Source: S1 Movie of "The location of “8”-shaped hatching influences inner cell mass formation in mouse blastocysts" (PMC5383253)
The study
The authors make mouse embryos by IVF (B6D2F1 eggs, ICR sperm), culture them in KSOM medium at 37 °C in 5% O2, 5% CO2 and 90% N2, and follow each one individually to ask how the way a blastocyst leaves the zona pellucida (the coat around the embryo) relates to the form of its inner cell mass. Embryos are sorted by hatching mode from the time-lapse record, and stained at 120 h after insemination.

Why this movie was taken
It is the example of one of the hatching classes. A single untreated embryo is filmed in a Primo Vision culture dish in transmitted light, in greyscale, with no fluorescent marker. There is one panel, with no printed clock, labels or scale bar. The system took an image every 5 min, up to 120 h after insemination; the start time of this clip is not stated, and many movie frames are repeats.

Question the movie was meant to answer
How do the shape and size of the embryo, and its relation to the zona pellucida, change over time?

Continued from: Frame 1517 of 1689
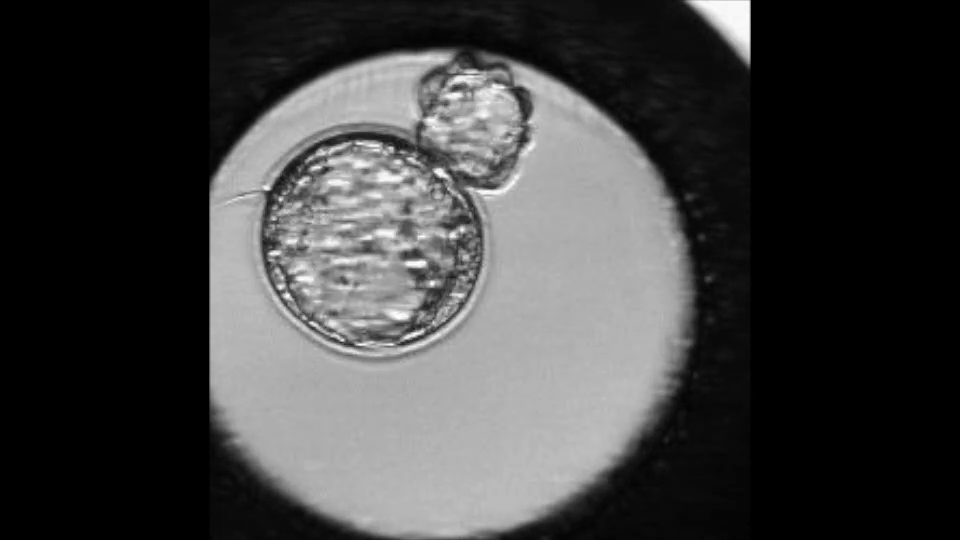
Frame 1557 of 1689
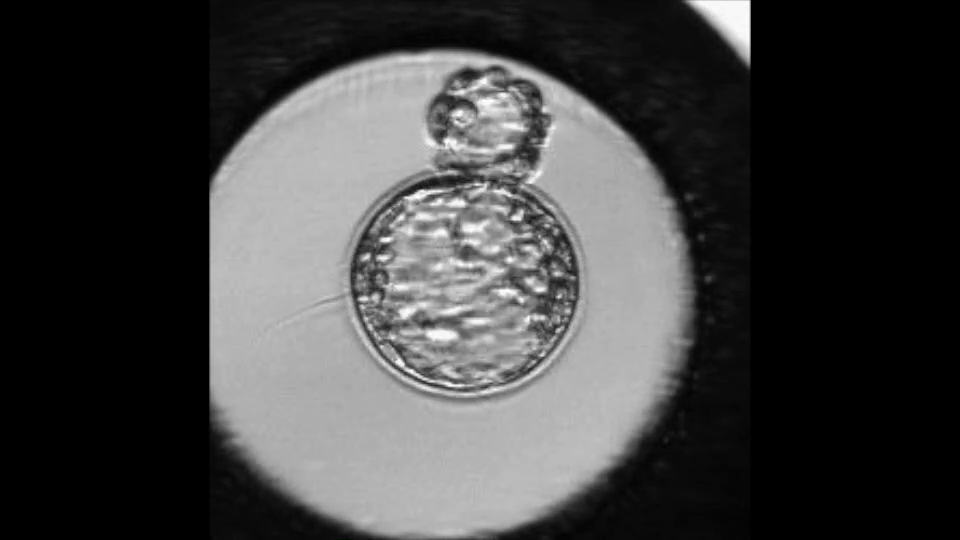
The trophectoderm sac goes through another abrupt collapse and slower refill, following the possible contraction I flagged at the end of the last interval. It first fills slightly around a clear cavity. Near frame 1532 it suddenly loses almost a third of its outline area, mostly in length, with a width loss of about a tenth, as wall cells round up into a thicker, lobed rim. It then regains its width step by step. A leak or actomyosin contraction would suit the sudden loss, and resealing with pumping the slow return. A smooth round vesicle becomes distinct inside the shrunken sac and is still there after refilling. It may be a swollen cell or a separate fluid pocket, perhaps the one seen earlier, so the refilled cavity is less simple than before.

The zona and the taut body inside it show no clear net size change, again suggesting little coupling through the cell-packed neck in this cycle.

The sac and far-flank filament turn together by about 30°, mostly late in the interval, supporting their anchorage. Rounded cells now line both flanks of the encapsulated body. Because this appears with the turn, a roll explains it as well as cell rearrangement, and the inner cell mass remains hard to place. Hatching has not visibly advanced.

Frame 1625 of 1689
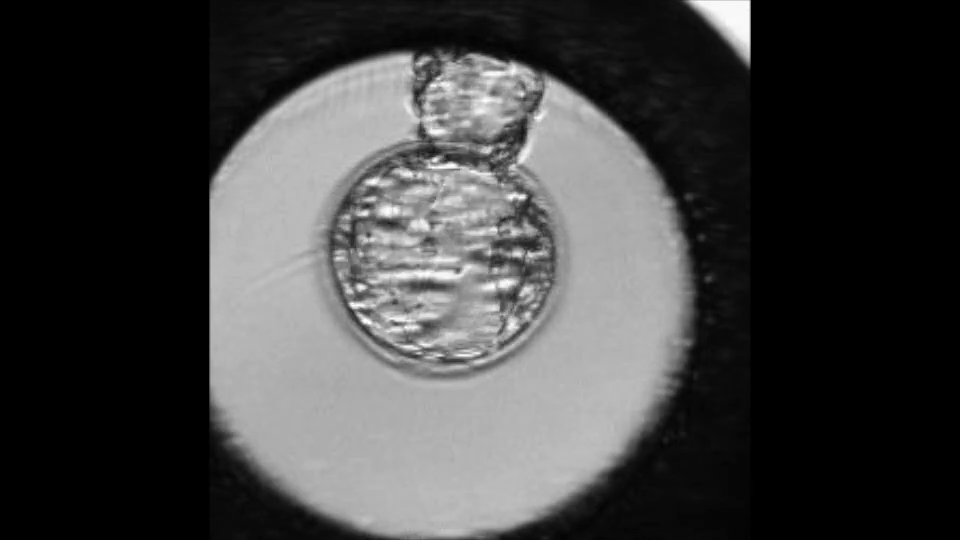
The trophectoderm sac goes through another quick collapse and slower refill. It first fills slightly, then loses about a quarter of its width and crumples into a dense cluster with almost no clear cavity. The cavity soon reopens, and the sac widens to about a tenth beyond its starting width. Its far end lies in the well's shadow by then, so its full volume is uncertain. Recovery from so complete an emptying suggests that its cells can still reseal and pump. A round vesicle reappears at the same side of the wall after the collapse, favouring a swollen cell or sealed pocket that does not drain with the main cavity; it is not distinct at the end.

The zona and encapsulated body keep their widths even at the sac's smallest, so the neck again appears plugged. Late on, the sac overhangs the zona and a dark cell strand joins them mainly at one side, hinting at a breach narrower than the sac's base. The denser granular band, possibly including inner cell mass, remains inside; the opposite flank looks thinner, perhaps through roll or defocus.

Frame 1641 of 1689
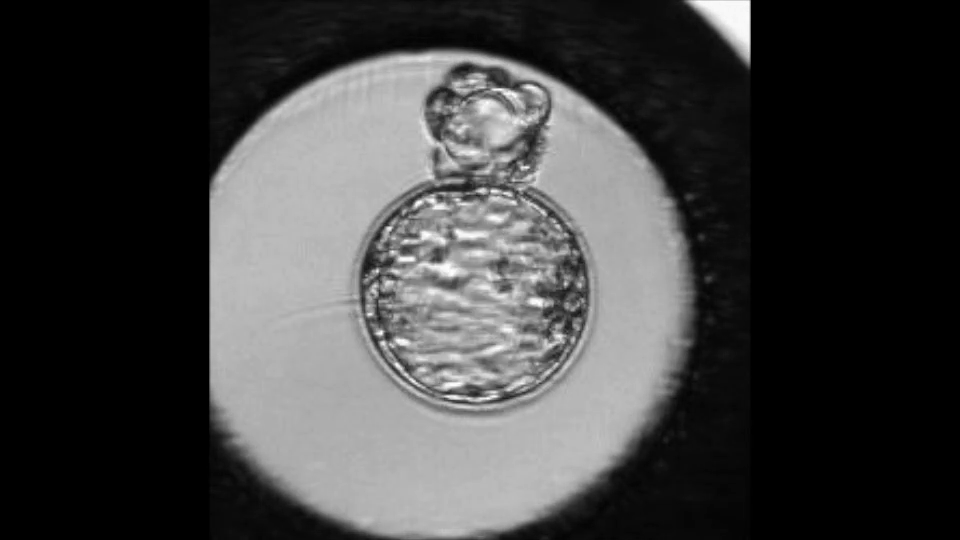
The trophectoderm sac undergoes a mild deflation while staying an organised, fluid-holding epithelium. It narrows by up to about a tenth and then regains roughly half of that loss, while its clear cavity shrinks more noticeably as wall cells round up into a scalloped rim. Several of these bulging cells, or blebs, become distinct at the far end, partly because the sac leaves the well's shadow. A small leak or actomyosin contraction would explain this, with pumping probably limiting the loss.

The zona and the taut body inside it keep their size, so the neck still appears plugged. The sac now sits on a broad base, so the one-sided strand I noted last time was at least partly an effect of viewing angle; the breach itself stays unresolved.

Midway, a granular clump stands out sharply against the blastocoel on the flank near the exit. It probably includes the inner cell mass, still inside the zona. It then looks flatter, but the sac and filament turn back together, so roll could account for that.

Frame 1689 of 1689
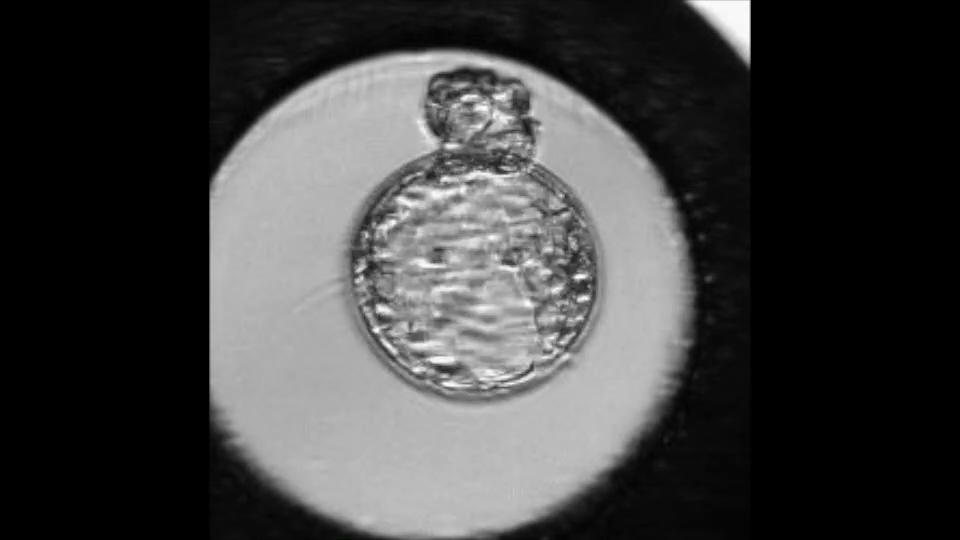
The trophectoderm sac ends the film in another deflation, while the part still inside the zona expands again. The sac first fills slightly, then loses volume abruptly near frame 1656. It partly reopens as a scalloped sac, then crumples at the very end to a shorter, darker cluster about a tenth narrower than at the start. At the first quick loss the encapsulated body widens by about 6%, nearly a fifth in volume if spherical, pressing closer to the zona, which widens by only 2-3% in that step. The expansion does not stop there: the zona goes on stretching, to about 6% above its earlier diameter by the end, its widest in the film.

The shared timing hints that fluid was pushed back through the neck, so "plugged" in the last intervals was too strong: it is probably leaky at times. But the sac is too small to supply all of that gain, and the later growth continues while the sac partly refills, so renewed trophectoderm pumping probably contributes; a roll or focus change may exaggerate the sudden step.

A granular clump regains a sharp border with the blastocoel on the flank opposite the filament, probably including the inner cell mass, still inside the coat. The film closes with the blastocyst 8-shaped and only partly hatched.

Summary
A mouse blastocyst hatches by pumping fluid. Trophectoderm seals its junctions, ions and water enter the blastocoel, and pressure stretches the zona; this mechanism is known from other work, not shown here. Repeated frames and an unstated start prevent reliable conversion to hours, so times are movie frames.

The embryo begins as a morula nearly filling a thick zona (frame 1). By frame 213 it has cavitated, with one brief partial collapse. By frame 329 the zona is stretching and thinning, and a small bleb has appeared outside it. By frame 545 this has become a trophectoderm sac beside one end of the granular crescent that probably holds the inner cell mass, and it has already collapsed and refilled twice (near 443 and 492). From about frame 579 to the end, the blastocyst stays 8-shaped. The sac repeatedly collapses, often abruptly, and refills slowly. The encapsulated part mostly stays taut, with a local retraction around frames 810–850 and a broader shrinkage around 1353–1375. In frames 1641–1689 it expands again as the sac deflates. The embryo never escapes, and the granular mass probably containing the inner cell mass remains inside.

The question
The movie answers the question clearly for outer shape and size, and partly for the embryo's relation to the zona.

The embryo changes from a lobed ball to a taut sphere (frames 1–329), then to an 8-shape. Between frames 1 and 1689 the encapsulated part widens by roughly half, about three- to fourfold in volume if spherical, and the zona by roughly 30–35% as it thins. Most growth precedes frame 545; size then plateaus or dips slightly until the late expansion, which takes the zona to its widest. The zona is elastic: it narrows by about 3% when the inner body shrinks (1348–1372) and recovers.

The breach itself is never resolved, but it never visibly opens wide. The authors' "U"-shaped example instead is labelled as forming a wide zona slit, through which its body emerges broadly. In another mouse study, 8-shaped blastocysts had openings under 25 µm and only 3–4% of cultured ones hatched fully (PMC4682972). Without a marker, and with the embryo rolling, inner cell mass form cannot be judged reliably. One embryo also cannot link hatching mode to that form.

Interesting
1. The two compartments often behave separately: the sac collapses while the encapsulated part stays taut (frames 442–496, 964–993, 1576–1625). Yet the inner part shrinks with the sac near 1290 and 1353, retracts before it near 810, and expands as it empties near 1656. Cells may plug the neck as a leaky valve. Mixed behaviour: fairly sure; valve: a guess. Test: inject fluorescent dextran into one compartment and image the neck in 3D.

2. The sac refills after nearly complete collapse, even when its outline area falls by more than half (1288–1291), but a round vesicle inside it seems to persist (frames 1534–1618). Recovery suggests retained sealing and pumping; the vesicle could be a swollen cell or sealed pocket. Refilling: sure; vesicle identity: unsure. Test: membrane and death dyes, ZO-1 staining, and ouabain or blebbistatin to separate pumping from contraction.

3. A filament on the zona's far flank, first visible near frame 520, turns with the sac (frames 1517–1557), so it is probably anchored. It could be a sperm tail left from IVF, a trophectoderm process through a second tiny opening, or debris. Anchorage: fairly sure; identity: unknown. Test: label membranes, F-actin and acetylated tubulin, with electron microscopy of the zona.

